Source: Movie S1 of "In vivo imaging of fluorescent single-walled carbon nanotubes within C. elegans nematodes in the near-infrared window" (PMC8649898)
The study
The authors feed C. elegans with single-walled carbon nanotubes wrapped in single-stranded DNA, (GT)15, which fluoresce in the near infrared, and test their use as imaging probes inside the worm.

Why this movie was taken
It is part of the tests of how worms tolerate the nanotubes. Wild-type N2 worms were shaken for 24 h at 20 °C with 300 mg/L (GT)15-nanotubes, the highest concentration used, plus OP50 bacteria as food. They were then washed twice and mounted on 3% agarose with 0.2 mM levamisole, under a sealed coverslip. Single brightfield panel, 20x objective; no fluorescence is shown, so grey levels do not report nanotubes. The printed clock runs from 0 to 1977 s; the frame interval is not stated. Scale bar 100 µm.

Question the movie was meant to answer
After this exposure, do the worms move, and if so, how much and in what way?

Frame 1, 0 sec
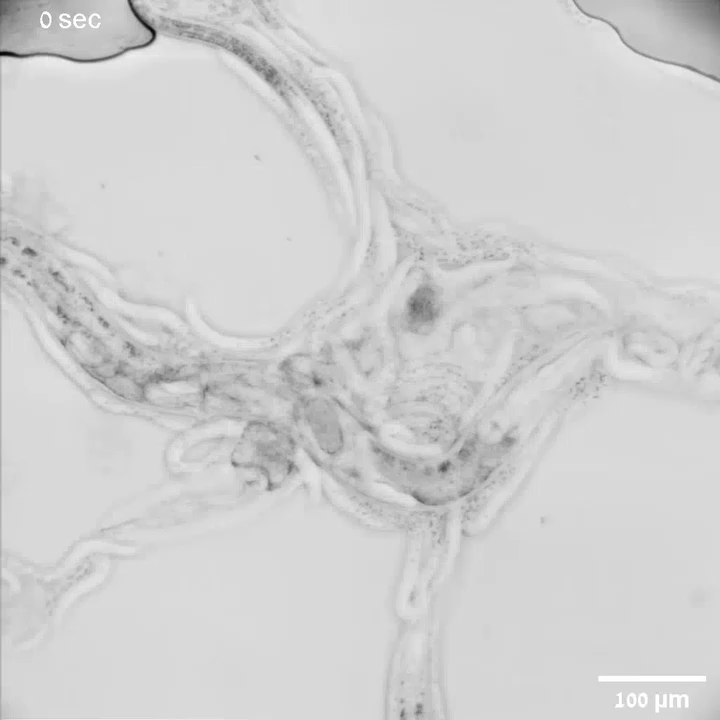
The system is a cluster of *C. elegans* whose movement depends on body-wall muscle. Motor neurons release acetylcholine to contract muscle on one side of the body while GABA relaxes the other, and this alternation, working against the pressurised body and elastic cuticle, sends bends along the worm. Feeding uses a separate pump, the pharynx, which passes bacteria, and here presumably the swallowed nanotubes, into the intestine. The movie asks whether nerve and muscle still work after 24 h with nanotubes. Levamisole complicates the test: it activates acetylcholine receptors on body-wall muscle and drives sustained contraction, so stillness alone would not show toxicity, whereas coordinated bending would show surviving neuromuscular function.

The worms now lie tangled and overlapping, apparently at mixed stages. Many slender bodies, roughly 15 µm wide, fit young larvae, while broader bodies with dark granules look like older animals; the granules are probably intestinal storage and lysosome-related organelles, and brightfield cannot identify nanotubes among them. An oval of about 55-60 by 28 µm in the tangle is the size of an embryo, though its identity is uncertain. Many bodies are smoothly curved, some tightly looped, but a single frame cannot separate active bending from a held posture or paralysis.

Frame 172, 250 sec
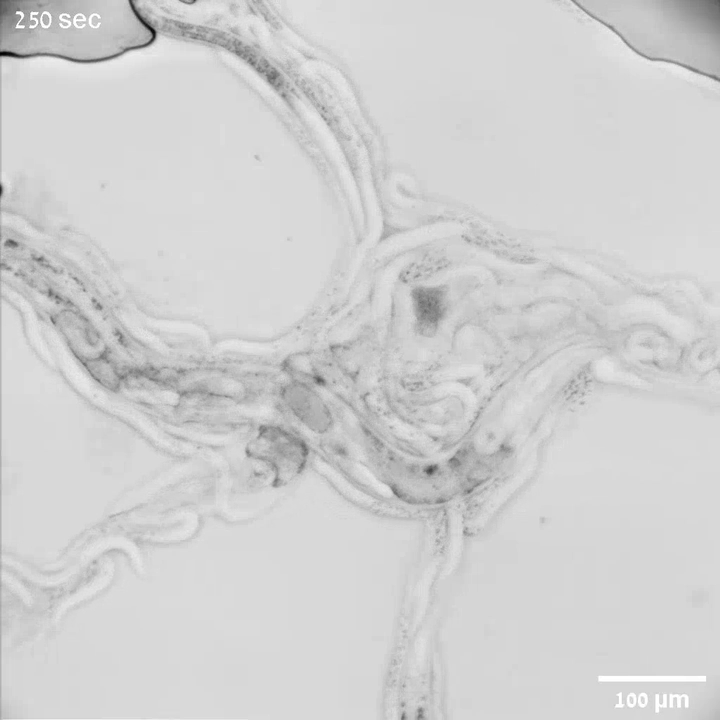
The young larvae still have working nerve and muscle: they are bending and changing position, so the curved postures in the first note were not simply paralysis. Beside the dark, crumpled mass, a looped larva gives way to a body stretched along the tangle's edge by about 39 s. A larva there is sharply bent by 206 s, and by 250 s the arrangement has changed again; overlap makes its identity uncertain. Elsewhere slender bodies slide along the shared strands, and one now curls out from the upper junction. Reversing bends require alternating contraction and relaxation, which sustained levamisole contraction should prevent, so the drug has probably not fully acted on these animals.

The broad, granular body below the centre keeps its curve but is not fixed in place: it slides about 15 µm along itself by 57 s, then about 35 µm the other way by 167 s, and then holds. The embryo-like oval makes the same shifts, so it probably lies inside this animal, as an embryo in the uterus of a gravid adult would. Slow crawling could drive the slide, or neighbours could be pushing a drugged, poisoned or dead body.

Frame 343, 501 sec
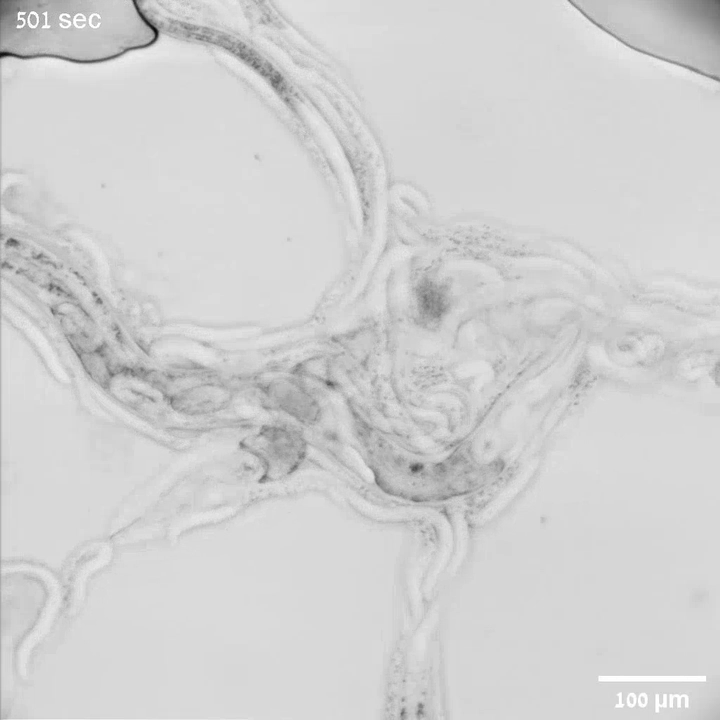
Something is moving the broad granular body along its own curve in larger strokes than before. The oval and the body's darkest granule advance slightly, slip back by about 334 s, then advance together by roughly 75 µm to a maximum near 450 s, and return fully by about 485 s, while the dark crumpled mass beside them barely shifts. The advance is toward the end that carries a small round structure with a dark centre, which resembles the grinder of the pharynx; if so, that end is the head. Coupled travel keeps supporting an oval inside the same animal. The body slides through a bend that hardly changes in space, so the frames do not yet show whether its own muscle or larvae pushing on or inside a paralysed or dead adult drive the motion.

The young larvae stay vigorous. One loops beside the crumpled mass at 374 s, curls beneath it by 418 s and has gone by 501 s, and others reshape the lower-left strand. Levamisole still has not stopped them.

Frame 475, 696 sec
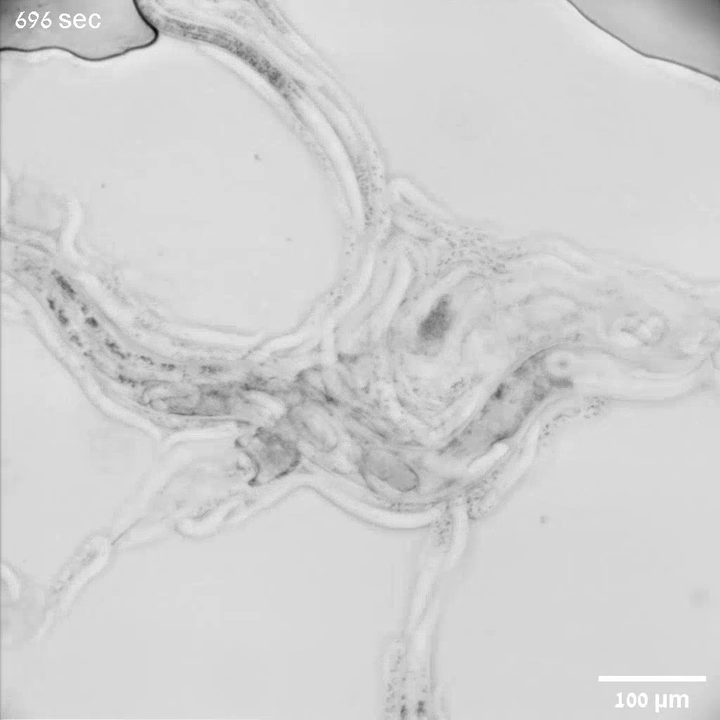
The broad granular animal is probably a living, gravid adult pushing forward with its own muscle. The round structure with a dark centre sits just ahead of the granular intestine, a pale tube as wide as the body continues in front of it, and it travels with the animal, fitting the grinder-containing terminal bulb of the pharynx and marking the head. The adult advances about 45 µm by 583 s, slips back about 50 µm by 625 s, then moves roughly 135 µm head-first by 696 s. The bulb, intestinal granules and oval shift by similar distances, as do further ovals and granules in the left strand, so these probably belong to one long body carrying several embryos.

Its front now follows a new bend past the barely moving crumpled mass, which weakens paralysis, death or passive pushing as explanations. Even so, roughly 2 µm/s is far below normal crawling; levamisole, crowding or nanotubes could each contribute. A pale, finger-like body beside the anterior intestine shifts with the adult and keeps the same shape and place, which fits the anterior bend of its gonad better than an active larva. Free larvae keep bending.

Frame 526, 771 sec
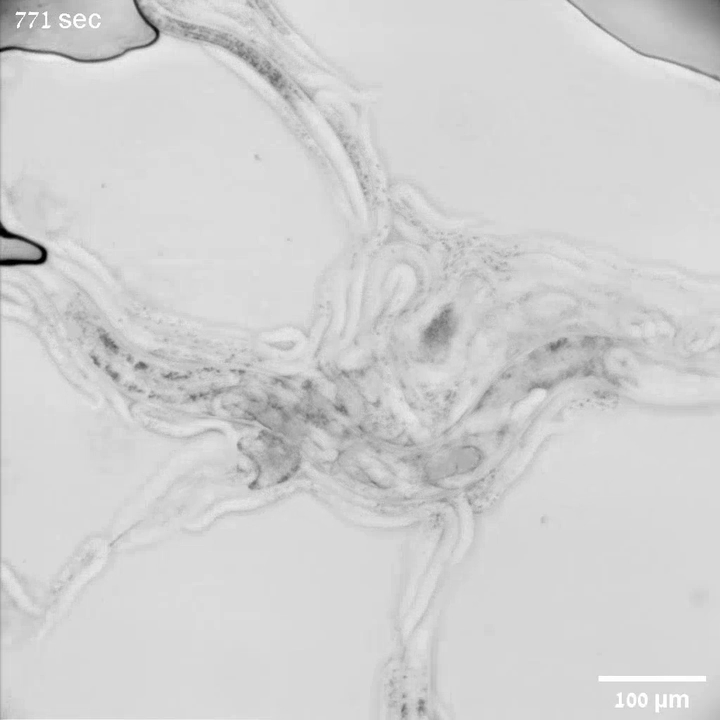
The adult pauses, then resumes crawling head-first: its tissues hold still or slip slightly back until about 722 s, then advance steadily to 771 s. The pharyngeal bulb, the oval and the posterior intestinal granules all travel roughly 55-65 µm, which strengthens the one-animal reading. This burst averages about 1.2 µm/s, still slow.

The oval swings from pointing down to pointing up toward the head as it rounds the curve. The bend stays fixed in space, but relative to the advancing tissues it passes backward along the body, as in normal crawling. Neighbours and the thin liquid channel could also steer the body passively. An apparent air pocket enters behind it from about 735 s, so capillary force may contribute, though not to the earlier advance.

The larvae remain flexible: one folds into a hairpin beside the crumpled mass by 722 s and unfolds by 771 s, while another hairpins near the upper junction. Levamisole has not locked their muscles.

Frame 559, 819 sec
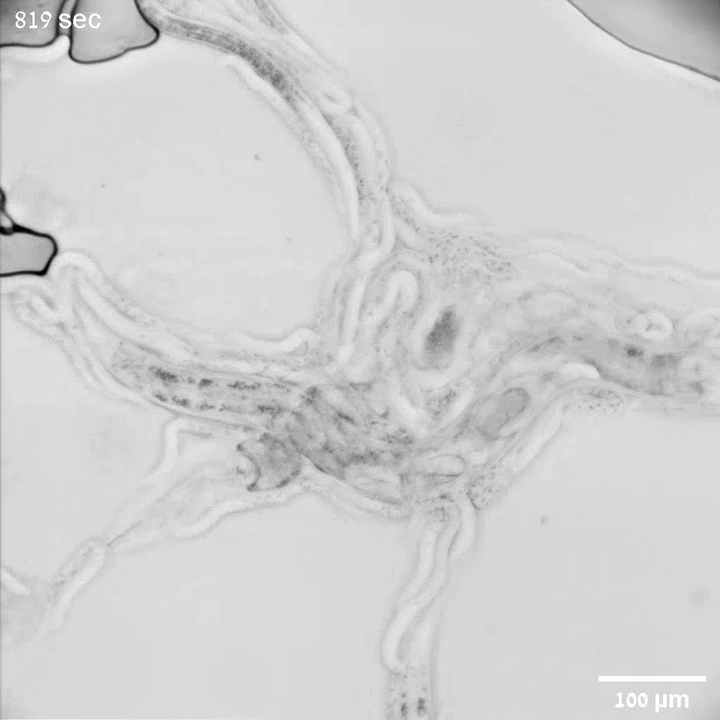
The adult keeps crawling head-first without visible slip-back, so its locomotion is now sustained for longer than in the earlier bursts. The pharyngeal bulb, oval and posterior granules each advance roughly 60-70 µm, about 1.3 µm/s, still slow. The oval climbs the curve as the bends stay nearly fixed in space, consistent with bends passing tailward along the body, although the film still confines it.

The rear air pocket widens and its tip moves about 10 µm, far less than the worm, while larvae beside the tail are not carried along. Bulk flow toward the head is therefore unlikely to be the main driver, though capillary force may assist. The posterior granules form two parallel rows, probably the intestine flanking its lumen; nothing identifies nanotubes there.

Larvae still reverse their bends: one arches away from the crumpled mass by 797 s and holds a sharp angle by 819 s, while another in the lower strand changes from nearly straight to S-shaped. Their nerve and muscle remain coordinated.

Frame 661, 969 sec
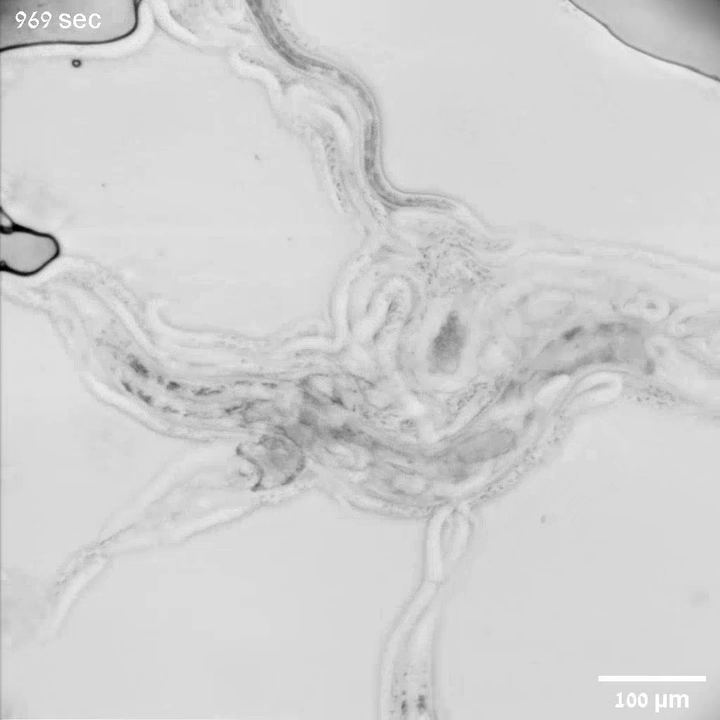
The adult now switches from crawling forward to backing up. Its oval travels another 80 µm toward the head end by 903 s and pauses, slips back about 20 µm by 942 s, then a further 100 µm by 969 s, ending behind its 819 s position. The posterior granules reverse by the same amounts, so the whole body moves. The retreat reaches roughly 4 µm/s and outpaces the advance. In other work, reversals recruit command interneurons such as AVA, which drive A-type motor neurons and send bends headward; a similar switch is probable here, perhaps triggered by touch or confinement. The rear air pocket's tip draws back less than 10 µm, far less than the worm.

The upper strand changes over at the same time. A dark-gut worm that had lain almost still along its inner edge slides more than 100 µm out toward the upper air pocket between about 898 and 930 s, while a slender dark gut pushes in alongside it toward the junction in deep S-shaped bends, the clearest undulation so far. Their matched timing would fit two animals, or one doubling back out of view. Larvae below also keep refolding. Levamisole and the nanotubes have therefore not abolished neuromuscular coordination, although normal vigour remains untested without the control.

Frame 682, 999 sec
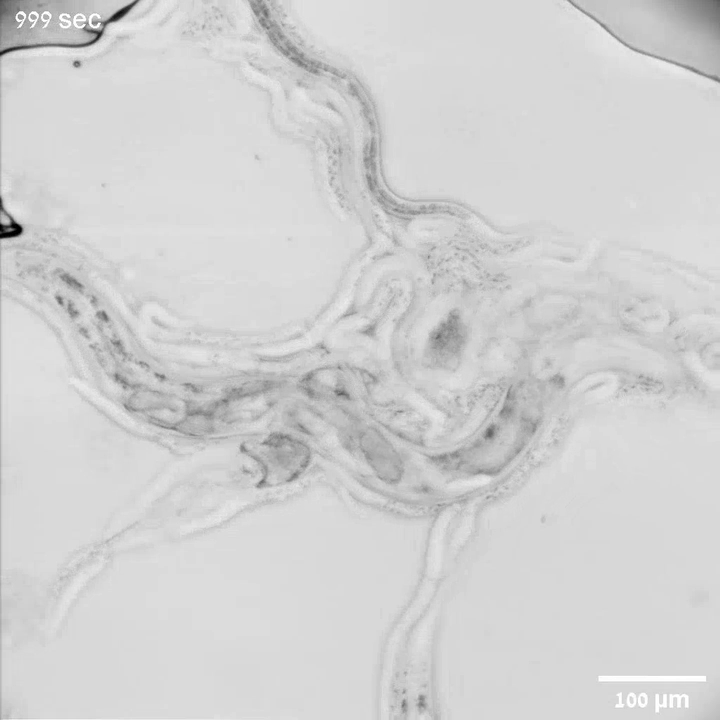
The adult sustains its reversal, backing tail-first about 100 µm in 30 s without a visible pause, a little over 3 µm/s. The front granules, the oval and the paired posterior granules all retreat by similar amounts, so the whole animal moves. The oval turns to follow the curve as the body backs through bends that stay nearly fixed in space. Relative to its own tissues, bends are therefore shifting headward, as in known backward crawling, which fits a continuing backward motor state, although the crowded film could also guide the body.

The rear air pocket now recedes roughly 40 µm, nearly out of view. The tail probably displaces liquid into it; larvae flanking the tail bend their tips but are not swept along, which makes bulk flow a weak explanation.

Near the posterior granules, the adult carries oval outlines with folded contours, possibly late embryos retained in the uterus. Stress and transfer to liquid are known to inhibit egg laying [PMC10987095], so 24 h of shaking could cause retention and it does not single out nanotubes.

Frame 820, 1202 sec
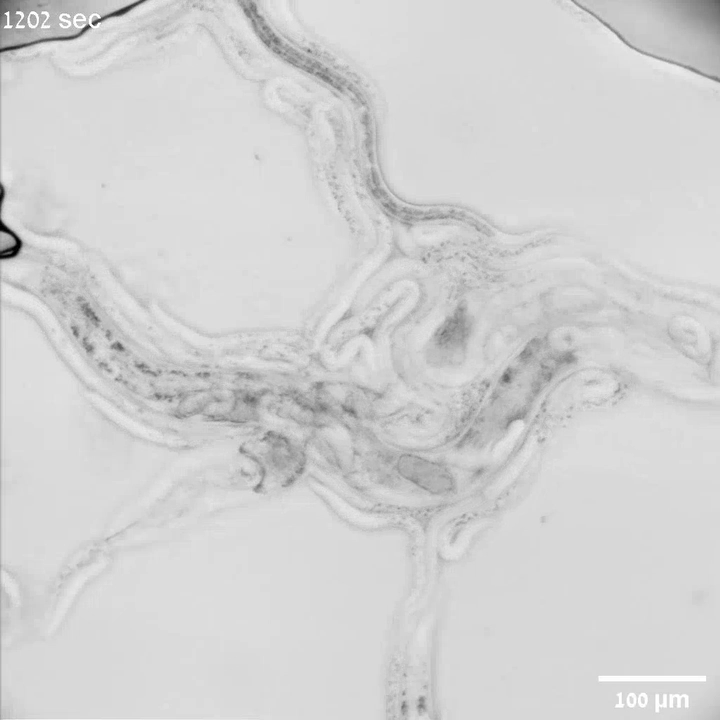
The adult ends its reversal and crawls forward again, so its motor system can still switch direction. The oval, front granules and posterior granules back up about 75 µm by 1035 s and nearly hold still until 1065 s. They then advance together by about 125 µm net to 1202 s, interrupted by one slip back of about 30 µm near 1115 s; the net pace is roughly 0.9 µm/s. The switch probably reflects a return from AVA-type reversal command to the forward circuit and B-type motor neurons. The rear air pocket is still smallest around 1101 s, after the advance has begun, so capillary pull is unlikely to have started it.

The folded outlines keep their order inside the adult, supporting retained late embryos; none is visibly laid, although levamisole is generally used to stimulate egg laying through the vulval muscles.

Larvae keep refolding, one forming a hairpin by the lower channel, while the dark-gut worm in the upper strand mostly holds its curve.

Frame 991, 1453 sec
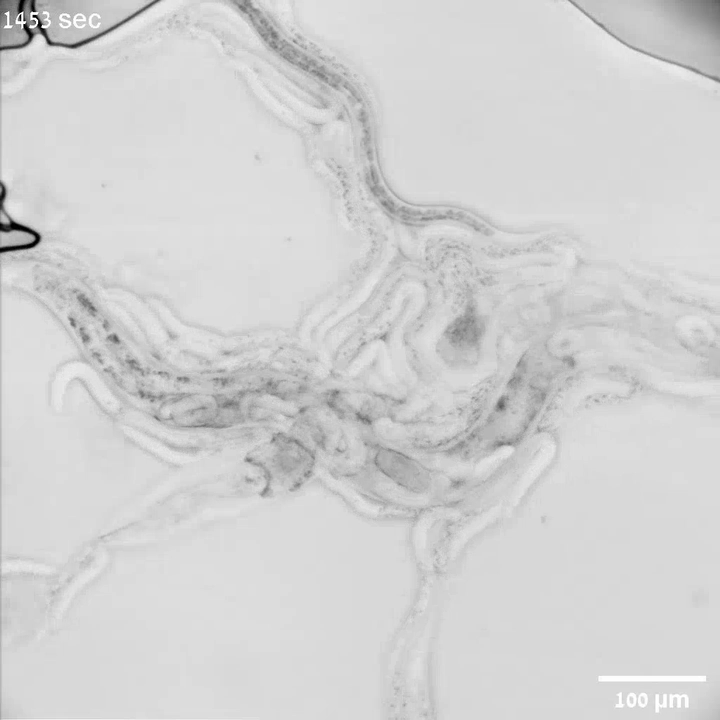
The adult is now shuttling rather than travelling: its motor system switches direction repeatedly, but the moves cancel out. The oval embryo, front granules and paired posterior granules advance about 15 µm by 1240 s, drop back about 35 µm by 1258 s and retreat a further 70 µm by 1325 s. They then push forward almost 90 µm by 1380 s, slip back 35 µm by 1400 s, advance nearly 50 µm by 1437 s and lose most of that by 1453 s, ending about 20 µm tailward. Matching shifts along the body again fit alternation between the backward and forward circuits, probably provoked by crowding.

The rear air pocket empties with the deep retreat and refills with each advance, so the worm's tail displacing liquid explains most of its changes; it ends longer but thinner than at 1202 s. Another pocket enters the upper strand, so slow drying cannot be excluded.

A folded outline inside one posterior egg, carried with the adult, strengthens the late-embryo reading. Beside it, a larva lifts away, folds back by 1413 s and forms a free hook by 1453 s, so its muscles still reverse bends. In the lower channel, a tapered body with paired granules, which had lain in place since the start, draws back about 25-30 µm out of view between 1415 and 1445 s. The dark-gut worm remains still; levamisole, rest or confinement could explain that.

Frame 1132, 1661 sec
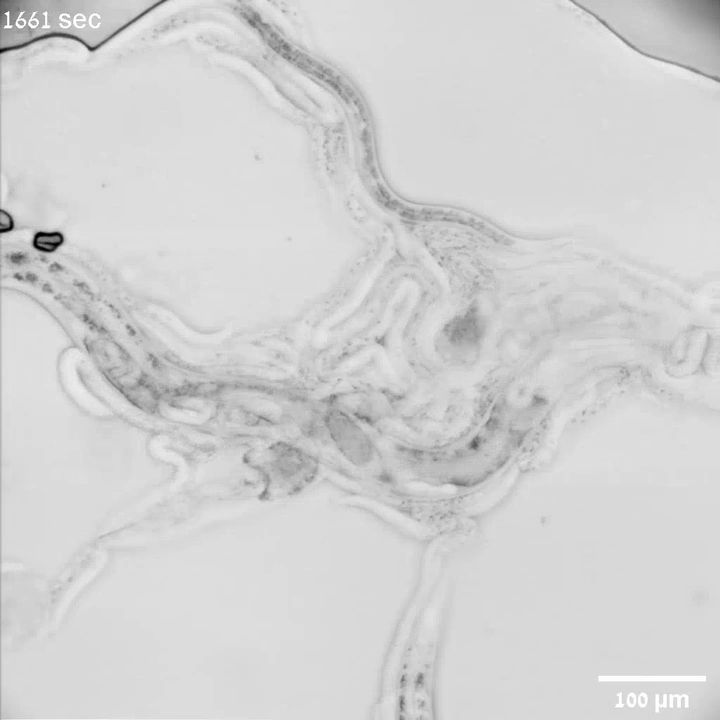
The adult makes brief forward pushes between stepped reversals, so its motor system still switches direction but sustains neither for long. Oval embryo, folded egg and paired posterior granules advance about 35-40 µm by 1494 s, lose this by 1515 s, pause until 1554 s and back up about 45 µm by 1605 s. They push forward about 25 µm by 1630 s and then lose that and more, ending roughly 65 µm tailward of 1453 s. The short strokes could reflect crowding, levamisole or fatigue; nanotubes cannot be singled out.

The rear air pocket grows with the first advance, then is pinched off to a bubble as the tail fills that channel.

The tapered worm with paired granules returns to the lower channel from about 1587 s and moves toward the tangle at roughly 1 µm/s. It leads with a pale, narrowing tip that shows no pharyngeal bulb, and its two granule rows resemble those near the first adult's tail, so this second large worm is probably backing in tail-first under its own power. Near that junction a larva uncoils, and beside the adult others fold into a hairpin and an S. The dark-gut worm creeps about 20 µm toward the tangle, so it is not fully immobilised.

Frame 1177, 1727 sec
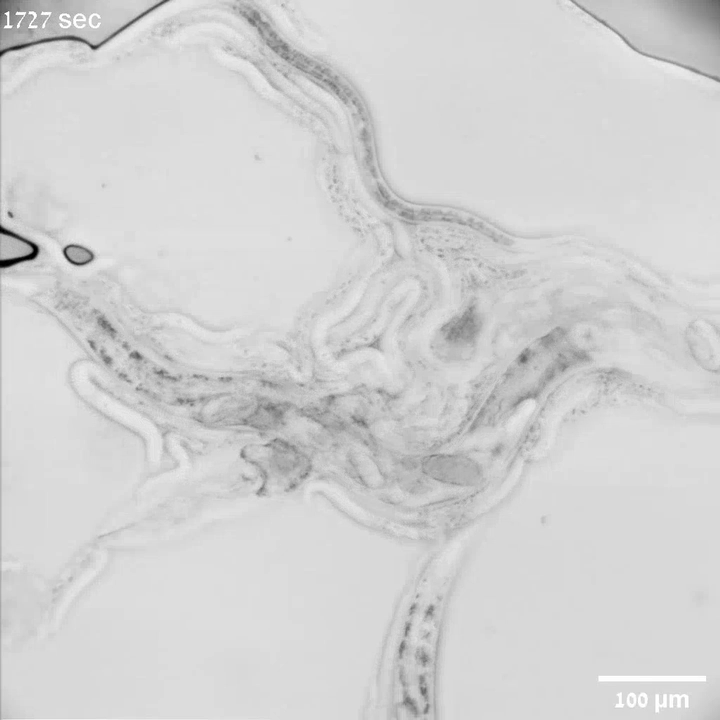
The adult switches from its halting reversal to a sustained forward run, so the earlier weak strokes were not lasting exhaustion or progressive paralysis. The oval embryo and folded posterior egg travel headward about 100-115 µm with no visible slip-back, slowly until 1683 s, then at roughly 2 µm/s. The forward circuit and B-type motor neurons are probably engaged again. The oval turns as the body slides through a nearly fixed curve, consistent with bends passing tailward, though the channel could also guide it.

The main rear air pocket re-enters only from about 1696 s, after the advance has begun, which supports displacement by the worm and not capillary pull. The pale finger-like body keeps its exact place beside the adult's anterior intestine, as a fold of its gonad would.

Free larvae reverse their bends within about 10-20 s: one hook opens and its free end bends again, while its neighbour flips between hook and S. The second large worm nears the tangle by roughly 40 µm, still tapered tip first and probably in reverse, but the dark-gut worm holds still.

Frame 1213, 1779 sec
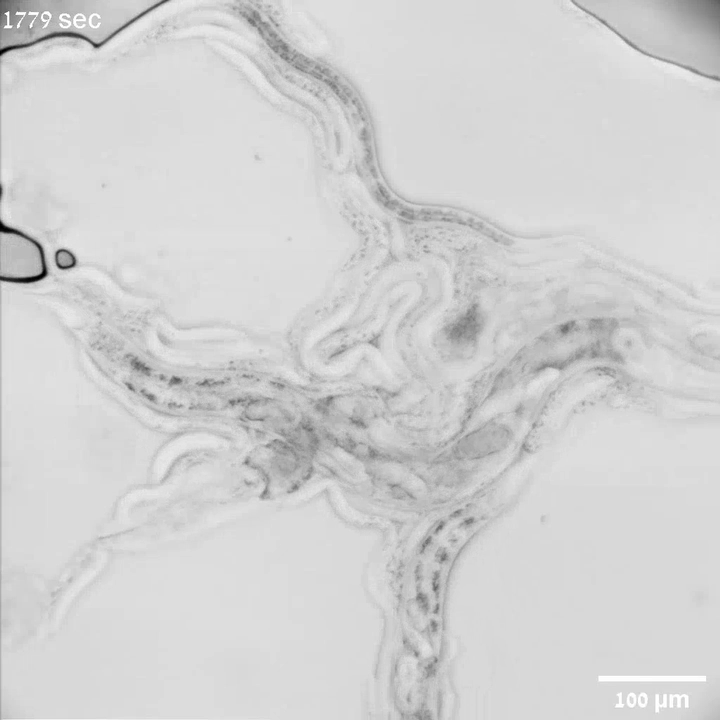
The adult keeps crawling head-first, but its run slows from roughly 2 µm/s to about 0.8 µm/s. The bulb, oval embryo, folded posterior egg and paired granules all advance about 40 µm without visible slip-back, so its forward circuit is probably still engaged against more resistance. The oval again turns through a nearly fixed curve.

The second large worm supplies a possible obstacle: its paired intestinal granules advance about 90-100 µm into the junction, mostly by 1753 s, then slow and bend around the corner. Its pale tip, tapering and without a visible bulb, goes first, so it is probably reversing. Its entry outpaces the adult, so it is probably propelling itself, although the channel may steer it.

Larvae still reshape actively. The hook beside the adult straightens and lies flush along its flank by 1771 s, while the adjoining bend opens into an arch; the two overlap end to end at 1735 s but separate again. Others form sharp folds above the adult's tail and in the upper strand, but the dark-gut worm stays still.

